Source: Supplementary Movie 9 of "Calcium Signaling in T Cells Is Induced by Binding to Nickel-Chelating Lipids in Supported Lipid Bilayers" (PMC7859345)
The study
The authors let Jurkat T cells settle on glass-supported lipid bilayers, with or without protein ligands anchored through nickel-chelating lipids, and use a calcium dye to ask whether and how the surface composition affects calcium signalling.

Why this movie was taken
It tests a second ligand-receptor pair on a blocked surface. The bilayer contains 10 wt% nickel-chelating lipid DGS-NTA(Ni), carries 1930 L3-12 TCR molecules per µm², and was blocked with bovine serum albumin (BSA). The Jurkat cells express non-signalling HLA-DQ8-glia-α1, which binds this TCR, and also rat CD48. They are loaded with Fluo4-AM (grey, brighter when intracellular calcium rises). Single panel, epi-fluorescence with a 10x objective; recording starts when cells are added. 150 frames, about 5 s apart, 750 s in total. Scale bar 50 µm.

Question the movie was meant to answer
Do cells landing on this blocked, ligand-bearing bilayer show calcium signals, and if so, in what fraction and how long after landing?

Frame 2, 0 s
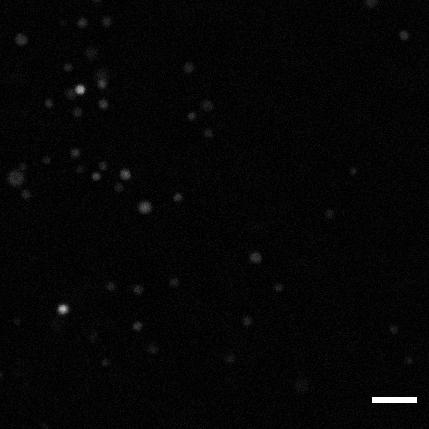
Jurkat T cells are sinking onto a supported lipid bilayer that displays the L3-12 TCR, which binds the HLA-DQ8-glia-α1 these cells express. That HLA is non-signalling, so the pair should hold the membrane close to the bilayer without itself sending a signal. The rat CD48 has no stated partner on this bilayer.

In T cells generally, a triggered receptor activates Lck and ZAP-70, then PLCγ1. The resulting IP3 releases calcium from the ER, and Orai1 channels open to sustain the rise, which Fluo4 reports as brightening. Other work suggests that close contact alone can trigger the cell's own TCR by excluding the phosphatase CD45. The experiment asks whether adhesion through this pair produces calcium signals once BSA has covered the exposed surface, including nickel-lipid sites that might otherwise bind cells non-specifically.

At the start, most of the roughly 40 visible cells are at rest, their dim Fluo4 consistent with low cytosolic calcium. Several are broad and blurred, so they are probably still above the bilayer, which also dilutes their signal. Two are much brighter: they may have landed and signalled already, or may be damaged or heavily dye-loaded. One frame cannot separate these, so the later time course must.

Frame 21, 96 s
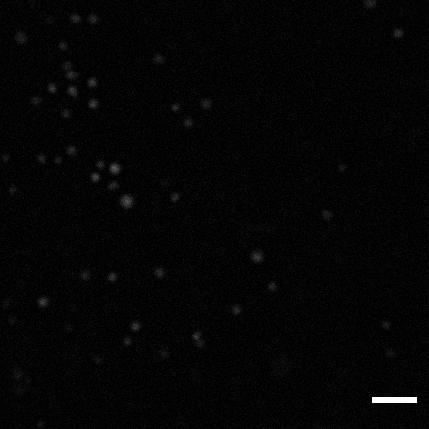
Calcium signalling here is rare, brief and unsynchronised: about four of roughly 50 cells have pulsed so far. The two cells bright at the start have fallen to near-resting Fluo4, both by about 35-45 s. Their recovery argues against damage or heavy dye loading, so they were probably caught late in a calcium pulse. Two resting cells then fired: one jumped between 10 and 15 s and was back at baseline by about 66 s, while another jumped between 25 and 35 s, dipped slightly, rose again at about 66 s and recovered by 96 s.

These pulses suggest ER release followed by pump clearance, without lasting Orai1 entry; the second peak may be a repeat release. Cells drift together by about 11 µm in the first 40 s and then hold their places, so they are probably settling, and both new responders had nearly stopped before they fired. Contact could have triggered them, but spontaneous firing or mechanical disturbance remains possible. Most settled-looking neighbours stay quiet, so reaching this blocked surface does not seem sufficient to signal within this interval.

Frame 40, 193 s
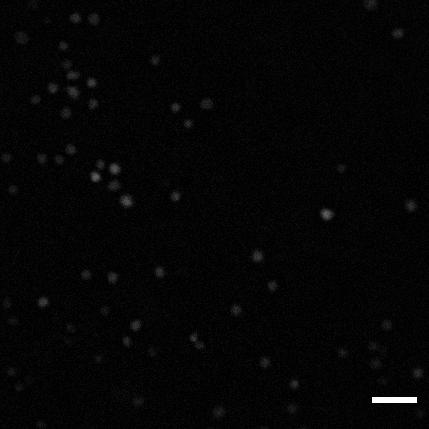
Calcium signalling remains a rare, cell-by-cell event. Two more Jurkat cells fire while the rest of the now roughly 65 stay near resting Fluo4. One, in a small group, brightens gradually from about 132 s, peaks at 167-172 s and has mostly recovered by 193 s, resembling the earlier brief pulses after a slow start. The other, isolated far from it, rises between about 142 and 165 s and is still elevated at 193 s. It may be clearing calcium more slowly or drawing on Orai1 entry, but it is too early to tell.

Both cells had barely moved since at least 96 s, so they probably fired well after landing. The first cell's close neighbours stay quiet, arguing against a shared mechanical disturbance or a released signal, and favouring spontaneous firing or a chance contact event.

New cells keep arriving. One sharpened as it settled by 127 s and has stayed dim for over a minute. Most settled cells hold position, consistent with TCR-HLA adhesion, though passive resting would look similar.

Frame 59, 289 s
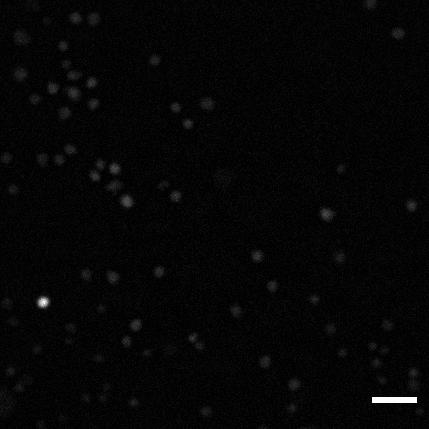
One Jurkat cell fires for the second time, giving the strongest response so far, while nearly all the others stay quiet. It is one of the two cells that were bright at the start: it drifted to rest by about 40 s, fell to resting Fluo4, brightens gradually from about 213 s, jumps between 223 and 228 s, stays high through 274 s and is only starting to fall at 289 s. A slow build-up followed by a steep rise suggests a threshold for regenerative release from the ER, and the longer high phase may reflect added Orai1 entry, although clipped brightness hides its true peak. The cell had held its position for about three minutes, so this pulse was not an immediate response to landing, and a cell that recovers and fires again is unlikely to be simply damaged.

The isolated cell that fired earlier has faded only partly and is still more than twice its resting level at 289 s, which favours slow clearance or waning Orai1 entry.

Several newcomers have appeared, some still blurred and probably sinking, and none visibly fires. Six cells giving seven pulses among roughly 80 strengthen the view that settling on this blocked, ligand-bearing surface rarely triggers signalling, though the latest arrivals have had little time.

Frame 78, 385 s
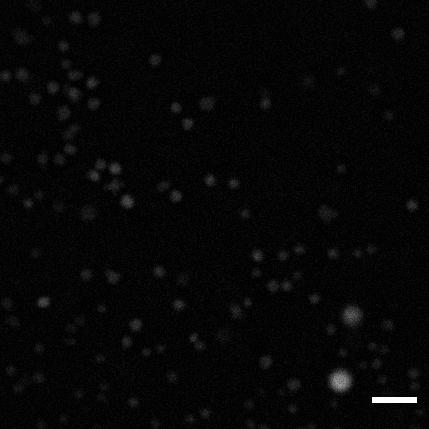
No new calcium rise can be confidently tied to landing here, although arrivals have raised the population to roughly 120 cells. The strongest responder is recovering: its Fluo4 drops quickly between 289 and 319 s, then more slowly, and remains slightly above rest at 385 s. Calcium clearance now outpaces release and entry, so any Orai1 contribution was probably temporary. The isolated earlier responder is back at rest by about 340 s, some three minutes after it fired, and has grown broader and flatter-looking, as a cell spreading on the bilayer or swelling would.

Two bright, unusually large bodies arrive. One is first a broad haze at 340-355 s, then shrinks and brightens through 385 s, as expected of something sinking into focus, so its brightening is not by itself a calcium rise. The other sharpens from haze between 350 and 360 s and then keeps a steady size and signal. Each spans about 25 µm, twice its neighbours, so they may be swollen or damaged cells, tight clumps, or cells still above focus with already high calcium.

Ordinary newcomers near them settle and stay dim, again arguing that contact with this blocked surface seldom triggers signalling.

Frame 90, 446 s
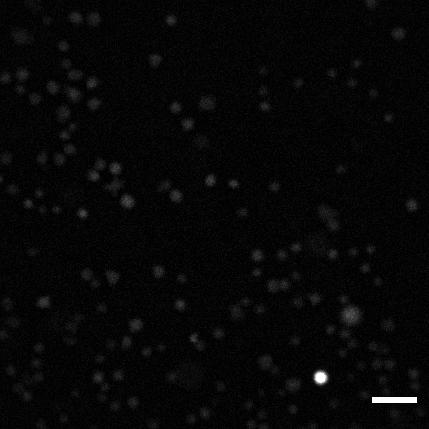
No settled Jurkat cell clearly starts a new calcium signal, although arrivals have brought the count to roughly 150. The brighter of the two large bodies turns out to be a single compact cell: it shrinks from about 25 to 15 µm and brightens to clipping by about 405-416 s, while its sideways drift slows almost to a stop. Its earlier size was therefore mostly defocus, not swelling or clumping. Its total light was already as high when it was still blurred at 380 s, so its Fluo4 signal was probably high before contact and was not triggered by this surface. It stays clipped through 446 s, which could mean sustained calcium entry, a leaky membrane or heavy dye loading; clipping would hide a modest decline.

The other large body keeps its place, breadth and brightness. That makes continued sinking unlikely and favours a swollen cell or clump. Newcomers settling beside it stay dim, so signalling remains the exception on this blocked surface.

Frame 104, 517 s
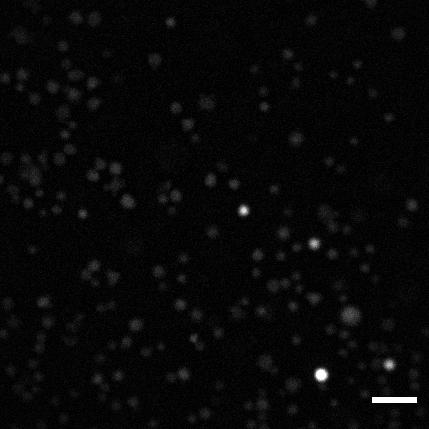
Calcium signalling picks up slightly: three more Jurkat cells fire, bringing the responders to about nine among roughly 190 cells. The first is the clearest case so far of a rise close to landing. It is a broad haze at 446 s, a dim, sharpening cell at 456 s and bright by 466 s. Focusing alone would conserve its light, but its total Fluo4 triples between 456 and 466 s, so the calcium rise is real. It fades slowly and is still elevated at 517 s.

The other two had settled about 90 and 130 s before they fired. One brightens slowly from about 480 s and jumps between 502 and 507 s; the other, far from it, rises from about 502 to 512 s. Delays from landing thus range from seconds to about two minutes, pointing to chance triggering or spontaneous firing rather than a fixed response to contact. Their neighbours stay quiet.

Cells that landed in the first minute have meanwhile broadened to about 11-12 µm, while recent arrivals beside them are about 8 µm, so resting cells probably flatten and spread on the bilayer, or swell, without firing.

The clipped cell has not recovered after about 100 s, making damage or heavy dye loading more plausible, though sustained entry remains possible.

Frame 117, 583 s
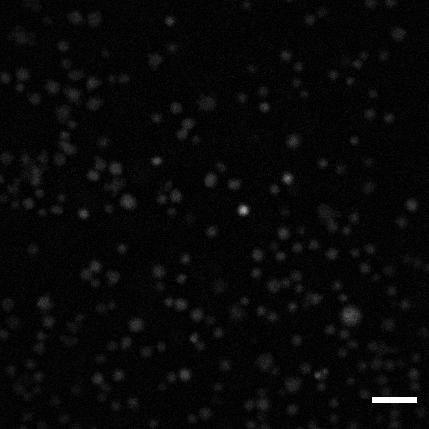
The persistently clipped Jurkat cell appears to rupture: it stays saturated through 562 s, then collapses by 573 s into two small, faint fragments at the same spot. Pump clearance would dim a whole cell, so lysis with Fluo4 spilling into the medium fits better. Its high calcium was probably overload in a dying cell with a leaky membrane, not ligand-driven signalling or mere heavy dye loading. Its neighbours stay dim, so whatever it released triggers no visible response.

The three recent responders behave as living cells with different clearance. Two are back near rest by about 570 s, one after roughly 60 s and the other after roughly 100 s of raised calcium, while the third fades slowly and is still clearly raised at 583 s, perhaps with some lingering Orai1 entry.

Two newcomers show modest brightness. One keeps constant total light from about 537 s as it sharpens, so it is only reaching focus. The other descends as a haze from about 563 s and is compact and bright by 583 s; most of its light is already present while it is blurred at 573 s, so its calcium was probably raised before it reached the surface. The crowded, settled majority remains quiet.

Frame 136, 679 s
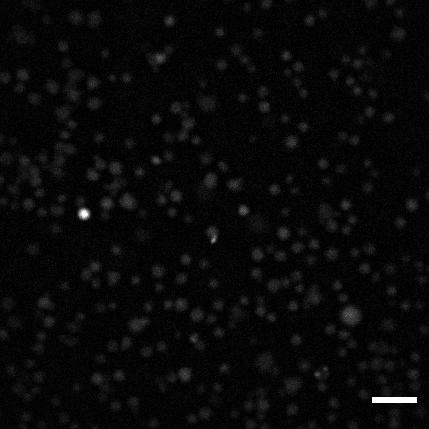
Calcium signalling stays rare and independent of any fixed landing delay. One Jurkat cell, settled for over four minutes, brightens gradually from about 655 s and jumps to clipping between 674 and 679 s; this suggests a threshold for regenerative ER release, while close neighbours remain quiet. A newcomer shows the opposite timing: it is in focus and dim at 624-629 s, jumps several-fold by 634 s and fades to near rest by about 680 s, a genuine pulse within about 10 s of landing. One of the modestly bright cells noted at 583 s fades within about 30 s, and the slow earlier responder is still well above rest.

Another arrival descends as a broad haze from about 639 s, is compact and bright at 659-664 s, then fades smoothly over about 25 s. It stays in one piece and leaves a dim cell, unlike the abrupt fragmentation of the ruptured cell, so a calcium pulse already under way before contact fits better than lysis, although dye leakage is possible. The ruptured cell persists as a loose ring of spots, probably dye-retaining debris. A bright crescent beside a settled cell began as a separate haze that sank there from about 644 s, so it is probably an arriving fragment or debris, not local calcium elevation.

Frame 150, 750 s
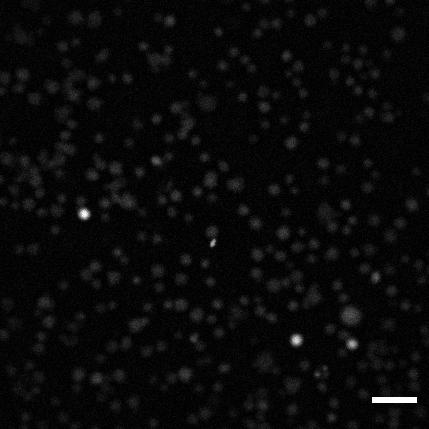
Rare, cell-by-cell calcium firing continues to the end. One Jurkat cell jumps to clipping between 710 and 715 s, then fades gradually, consistent with abrupt ER release and slower pump clearance. A second fires between 740 and 750 s, too late to show its recovery. A third brightens gradually and only modestly from about 710 s. All three had sat dim in place for roughly five minutes, and their neighbours stay quiet. The cell that fired by 679 s remains bright after 70 s, suggesting lasting Orai1 entry or calcium overload like that of the ruptured cell, while the slow earlier responder is still about twice its resting level.

The bright crescent lies clear of its dim neighbour by 689 s and turns independently, again as a fragment or debris would.

Overall, roughly 15 cells among about 300 responded, with delays from seconds to more than five minutes. Contact with this blocked surface, despite the TCR-HLA pair, therefore seldom triggers signalling; this movie has no ligand-free comparison, so these few pulses could be spontaneous.

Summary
Jurkat T cells settle onto a BSA-blocked bilayer whose L3-12 TCR can bind their non-signalling HLA. The pair should hold membranes close without signalling itself, while Fluo4 reports any calcium released from the ER or admitted through Orai1.

Visible cells rise from about 40 to about 300, and most settled ones stay dim. Two cells are bright at 0 s and recover by about 45 s; one of them fires again at 223-228 s, giving the strongest early pulse. Others fire singly: two by 66 s, two around 147-177 s, three at 461-517 s, and five between 634 s and the end; one more is already bright as it sinks in at 573-583 s. Some pulses clear within about a minute, consistent with ER release and pumping; others fade over 100 s or more, perhaps with Orai1 entry. One cell, bright before it landed and clipped by about 405-416 s, collapses into fragments at 562-573 s, so its calcium was probably overload before lysis. Quiet neighbours throughout show that signals do not visibly spread.

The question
Some cells signal, but few: roughly 15 of about 300, or 5%, the same as the fraction of 0.05 the authors report for this movie. The count is approximate because late arrivals were watched only briefly and focus changes can mimic brightening. There is no characteristic delay. Two cells fire within about 10 s of coming into focus (461 and 634 s), two after about 90-130 s (502-512 s), and four after roughly 280-340 s (674-750 s). The authors give an average signalling time of 250 s; the caption does not define it.

The movie answers clearly that most cells stay quiet, but only partly on delay, since exact contact is not visible. Companion movies supply context: on the unblocked bilayer with the same TCR the authors report a fraction of 0.52, many cells also fire on the ligand-free, unblocked bilayer with the same nickel-lipid content, and few do on the blocked CD2 bilayer. Blocking is therefore the likeliest reason for the silence, although the unblocked TCR bilayer carried less ligand (629 against 1930 per µm²). No blocked, ligand-free movie shows whether the ligand causes the few remaining pulses.

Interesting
1. Isolated, late and repeated firing. Settled cells fire minutes after arrival beside quiet neighbours, several after a slow build-up of 15-30 s, and one fires twice. This suggests spontaneous activity or chance triggering of the cell's own TCR; weak but real ligand-independent signalling on adhesive bilayers has been attributed to local CD45 exclusion (PMC7820804). The late timing is fairly certain; the cause is not. Compare TCR-deficient Jurkat cells, an Lck inhibitor and a ligand-free blocked bilayer; calcium-free medium or Orai1 blockade would test the slow recoveries.

2. A silent lysis. Neighbours stay dim when the clipped cell collapses at 562-573 s. In other work, ATP in damaged tissue acts on T cells through P2X7 receptors (PMC7297980); here it may be diluted or degraded. Rupture is likely, the explanation a guess. Add propidium iodide, lyse single cells by laser and apply ATP.

3. Holding still and broadening without signalling. Cells drift for about 40 s, then keep their places through 750 s while dim. They widen from about 7.5 to 11-12 µm over several minutes, while fresh arrivals in the same frames stay near 8 µm, so focus drift is not the reason. Settled cells in the blocked CD2 and unblocked TCR movies stay near 8-9 µm. TCR-HLA binding may let cells spread without triggering; swelling is the main alternative, and the accompanying rise in total Fluo4 is not explained by flattening alone. The arrest and broadening are clear, adhesion uncertain. Test with gentle flow, HLA blockade and interference reflection imaging of contacts.

